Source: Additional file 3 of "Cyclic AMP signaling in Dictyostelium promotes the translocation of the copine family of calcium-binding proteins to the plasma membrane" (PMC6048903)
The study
The authors express GFP-tagged copines, proteins with two C2 domains and an A domain, in the amoeba Dictyostelium discoideum (axenic wild-type strain NC4A2) and study their location in the cell and their membrane and lipid binding.

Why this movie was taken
It is one of a series testing each copine, tagged at either end, during a natural stimulus, cAMP, which transiently raises intracellular calcium. Here the cells express copine A with GFP at its C-terminus (CpnA-GFP); green shows where the tagged protein is. Cells were starved for 1 h, pulsed with 50 nM cAMP every 6 min for 5 h, plated with 2 mM caffeine (blocks their own cAMP production) and 2 mM CaCl2, then stimulated globally with cAMP solution (5 µM). Live laser scanning confocal, 60× oil objective, single panel, 3 s between images; 20 frames, so about 1 min. No clock or scale bar is visible; whether the first frame precedes stimulation is not stated.

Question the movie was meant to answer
Does the distribution of CpnA-GFP within the cell change after cAMP is added, and if so where, when and for how long?

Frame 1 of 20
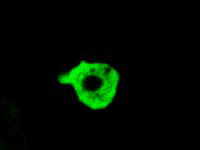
The cell is a starved, aggregation-competent *Dictyostelium* amoeba, primed by hours of cAMP pulses to make the surface receptors and G proteins that detect cAMP as a chemoattractant. In such cells, receptor activation is known to trigger actin remodelling and a transient rise in cytosolic calcium that depends on entry from outside and peaks at about 12 s (PMC13696953); hence the added CaCl2. Caffeine suppresses the cell's own cAMP relay, so the response should follow the applied dose. Copine A could read that calcium signal: calcium binding by C2 domains typically lets them attach to acidic phospholipids, so the protein could move from cytosol to membrane and return when calcium falls. In starved cells GFP-tagged copine A has been seen to do this for only about 1–10 s at a time (PMC1327671), so any response may be brief.

For now CpnA-GFP looks mostly cytosolic. It fills the cell body and a blunt, knobbed protrusion, with no continuous rim at the plasma membrane; the somewhat stronger peripheral signal is patchy and broad. The protein is excluded from a large, sharply bounded oval compartment, probably a vacuole given its size relative to the cell, though a nucleus cannot be ruled out, and from smaller vesicle-like spaces. None of these has a clear ring of copine. A neighbour barely expresses the construct. This resembles an unstimulated state, but the companion recordings were taken after stimulation, so cAMP has probably just been added.

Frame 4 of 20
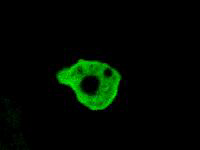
CpnA-GFP now shifts in relative amount from the cytosol toward the cell edge. The change is abrupt: the cytosol dims only slightly over the first 6 s, then drops by about 18% in the last 3 s, while the margin loses much less. A thin, uneven rim is left along the side opposite the protrusion, around the base and in patches along the top, about 1.3–1.4 times as bright as the cytosol beneath it; the protrusion has none. GFP alone, in a companion recording, never shows such a rim, and bleaching should dim rim and cytosol alike, so brief recruitment is the best reading. The rim has not brightened in absolute terms, so focal drift still needs caution. If cAMP was added just before recording, 9 s is close to the known calcium peak (PMC13696953), and the C2 domains are probably binding acidic lipids on the inner face of the membrane. Copine A also binds actin filaments when calcium is present (PMC6679068), so the cortex is a second possible site.

The vacuole-like compartments lack a clear copine ring, so recruitment favours the cell surface. The large one changes from oval to rounder, which fits a fluid vacuole better than a nucleus. A smaller one near the cortex enlarges and sharpens, perhaps a contractile vacuole bladder filling, or simply moving into focus. The protrusion broadens, showing that the cortex is still remodelling.

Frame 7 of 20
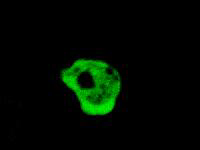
CpnA-GFP returns to the cytosol while the cell pushes out a new front at its base. The thin rim is still clear 3 s into the interval, strongest on the flank opposite the old protrusion. In the next 3 s it fades to a faint line there, and by the current frame the signal under that flank is even again from margin to interior. The rim was thus clear for only 3–6 s and gone within 9 s, a duration typical of the brief membrane visits GFP-tagged copine A makes in other starved cells (PMC1327671). Release as calcium falls would explain it, though cytoplasm is also moving through this plane.

As the rim fades, a smooth, round bulge and a smaller knob emerge at the base within 3 s, and a broad lobe then occupies that region while the old protrusion shortens. Such rapid, rounded growth suggests blebbing, in which pressure drives cytosol out where membrane detaches from cortex, though an actin-driven pseudopod is possible. Wild-type cells are known to bleb after a cAMP dose, as the first actin pulse disassembles (PMC3969243), but amoebae also do so spontaneously. Copine fills the lobe evenly, without a stronger edge, so its brightness probably reflects organelle-free cytosol rather than membrane binding; the mottled, dimmer zone behind it probably holds excluded organelles. The large vacuole shrinks in section and turns angular, probably squeezed by flowing cytoplasm or shifting in focus; it still has no copine ring.

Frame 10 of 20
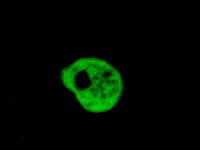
The cell is absorbing its new lobe back into a rounder body. The lobe keeps its bright, clear cytosol for about 3 s, then over the next 6 s mottled, organelle-rich cytoplasm moves into it, its shoulders smooth out and the opposite flank bulges. This supports the earlier reading that the lobe was bright because it lacked organelles, not because copine A bound there. Uniform cAMP is known to make amoebae round up ("cringe") within about half a minute, through cortical actin and myosin II; this could be such a response, but the cell's section grows slightly rather than shrinking, the old protrusion persists as a blunt corner, and a bleb healing would look similar.

CpnA-GFP remains cytosolic, dimmer in the former lobe. The periphery is somewhat brighter, but as a broad band of organelle-poor cytoplasm, not the thin rim seen earlier, so recruitment has not resumed. Two small vacuoles lie side by side at the cortex, and 3 s later only one is left, slightly deeper, which then elongates. The pair may have fused, or one may have discharged or left focus. The large vacuole still has no copine ring.

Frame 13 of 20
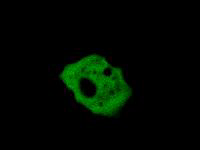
The cell ends its rounded phase and abruptly starts to extend again on several sides. For about 6 s it stays smooth and nearly round as the remaining mottled organelle zones shift and partly even out; within the next 3 s its section grows by about 17% and its outline turns angular, with broad corners at the former lobe and the flank opposite the old protrusion, where it advances most, and a pointed tip on the old protrusion. This probably reflects renewed actin-driven protrusion. In other work, uniform cAMP causes cringing followed by spreading in many directions, which this sequence resembles, but a disturbance from adding solution or a focal shift could contribute to so sudden a change.

CpnA-GFP stays cytosolic and enters the corners without a stronger edge. The cytosol dims as the cell suddenly widens, by nearly the same proportion, so the total signal hardly changes in that step. Thinning of the spreading cell or a focal shift therefore explains the final dimming better than recruitment or bleaching. The small vacuole returns to the cortex and becomes rounder and sharper beside a notch, perhaps a refilling contractile vacuole. The large one is carried toward the base of the cell; neither has a copine ring.

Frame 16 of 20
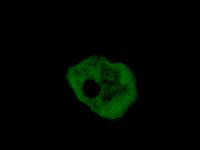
The cell commits its renewed extension mainly to one side, growing a broad, smooth front along the flank opposite the old protrusion. Over 9 s the angular corners there merge into one curved edge, while the old pointed tip draws back and blunts, so the cell body shifts toward the new front. Actin-driven protrusion with contraction at the opposite end probably drives this. The earlier hint of spreading in many directions after cringing has therefore not held up.

CpnA-GFP is relatively bright in a wide band inside the new front. The band is far too thick to be membrane binding and probably marks organelle-free cytosol, as the inner cytoplasm becomes darkly mottled with excluded organelles. The cytosol dims further without a thin rim appearing, so bleaching, thinning or focus still explains the loss better than recruitment. The small vacuole blurs, then disappears within 3 s as mottled cytoplasm takes its place: a contractile vacuole discharge, or a shift out of focus. The large vacuole rounds up, still without a copine ring.

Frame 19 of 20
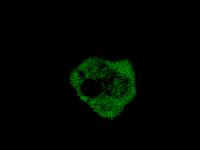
The broad front stops advancing along most of its width and pushes on only at one corner, which sharpens. A concave flank now separates this corner from the narrower lobe at the cell's base, and the lobe holds its position rather than growing. The old protrusion draws in further, so the cell body still shifts away from it. Actin-driven extension is probably becoming concentrated at the corner, while contraction pulls in the cortex between the two projections and at the old end.

CpnA-GFP still fills the cytosol, including both projections, with no continuous thin membrane rim. The organelle-poor cytosol no longer dims as it did before, whereas the organelle-rich interior darkens into several zones, one against the new front's flank and others merging visually with the large vacuole's inner edge. Steady bleaching would dim both, so organelle movement or a focal shift is more likely, without copine binding.

A small vacuole appears near the old tip, faint at first and distinct 3 s later. It lies about half a cell away from the cortical vacuole that vanished earlier, so it is probably a different one. It could be a contractile vacuole filling or a vesicle moving into focus, and it has no copine ring; nor has the large vacuole. With almost a minute recorded, the early rim has not returned in clear form.

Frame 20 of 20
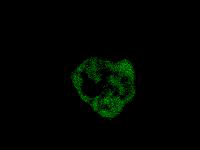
The cell's outline barely moves in these 3 s, apart from the sharp corner rounding into a blunt knob with a shallow notch beside it, so the cortex is still remodelling there. The larger change is inside: CpnA-GFP is lost from much of the central cytoplasm, and the organelle-rich zones widen and join into an irregular network. The small vacuole near the old tip now opens visually into the large one. They may have fused, but so many spaces darkening at once fits a shift in focal plane, with overlap, at least as well.

CpnA-GFP remains brightest in the knob and basal lobe, as thick cytosolic patches. A faint thin line appears along part of the upper edge and beneath the large vacuole. Repeated membrane visits by copine A are known in starved cells (PMC1327671), so a second one is possible, but the peripheral signal is mostly broader than the early rim and the line could be a sliver of cytosol squeezed between vacuole and surface; one noisy frame cannot decide. The movie therefore ends with a single credible recruitment, the brief one near its start, and with copine A otherwise cytosolic.

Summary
A starved *Dictyostelium* cell detects cAMP through surface receptors that remodel actin and briefly raise calcium, which could attach copine A's C2 domains to acidic membrane lipids. At 0 s CpnA-GFP fills the cytosol and is excluded from a large, probably vacuolar compartment. At 9 s the cytosol drops abruptly by about 18% and a thin, uneven rim stands out, clearest opposite the protrusion; it is still clear at 12 s, faint at 15 s and gone by 18 s. As it fades, the cell pushes out a rounded basal lobe that is probably bright because organelles are absent. The cell is round around 27–33 s, without shrinking, then widens abruptly and turns angular at 36 s. This resembles the cringe and renewed spreading known after uniform cAMP, but is not specific to it. A broad front grows opposite the old protrusion by 45 s; at 54 s only one corner of it is still advancing, beside a stationary basal lobe. At 57 s copine is patchy around a network of dark spaces. The cytosol holds steady from 9 to about 30 s, halves by 45 s as the cell spreads, then levels off, so spreading or focal shift contributes besides any bleaching.

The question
The movie probably answers yes, for one brief event. CpnA-GFP becomes relatively enriched at the cell margin at 9–12 s (frames 4–5), leaves a trace at 15 s (frame 6) and is cytosolic again by 18 s (frame 7). The rim is about 1.3–1.4 times brighter than the cytosol beneath it over much of the margin, and absent from the protrusion. GFP alone shows nothing similar, while tagged copine B shows rims of similar contrast about 10–15 s later in its recordings. Other work describes copine A's response to cAMP as faint, diffuse, and the first of the copines to come and go (PMC6679068), and calcium peaks about 12 s after uniform cAMP (PMC13696953). The rim emerges because the cytosol dims more than the edge, not because the edge brightens, so focal drift is not wholly excluded. Frame 20 shows a second faint edge, which is ambiguous. With one cell and no marked time of cAMP addition, the delay after the stimulus cannot be measured.

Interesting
1. The bleb-like basal lobe appears just as the rim fades (frames 6–7), and fills with cytosol before organelles enter. Copine A may leave the cortex as actin there disassembles, since it binds actin filaments, or the timing may be coincidence. Organelle exclusion is fairly secure; the mechanism is not. Imaging copine A with F-actin and membrane markers, with and without blebbistatin, would separate these.

2. The cell rounds, re-extends, and then narrows its growth to one corner (frames 10–20). This could be cringing followed by competition between fronts. Confidence is low to moderate, since the cell did not shrink and unstimulated cells also change shape. Buffer-only controls, a dye marking cAMP arrival, and Ras or PIP3 reporters would test it.

3. A small vacuole stays near the cortex for about 39 s, is briefly joined by a second, and vanishes at 42 s; another then appears near the old tip and finally opens visually into the large vacuole. None has a copine ring. The first could be a contractile vacuole, whose bladders last about half a minute in wild-type cells in water (PMC7262877), but focal movement is equally plausible. Fast z-stacks with dajumin or a membrane dye, under osmotic changes, would identify it and show whether copine A binds during discharge.

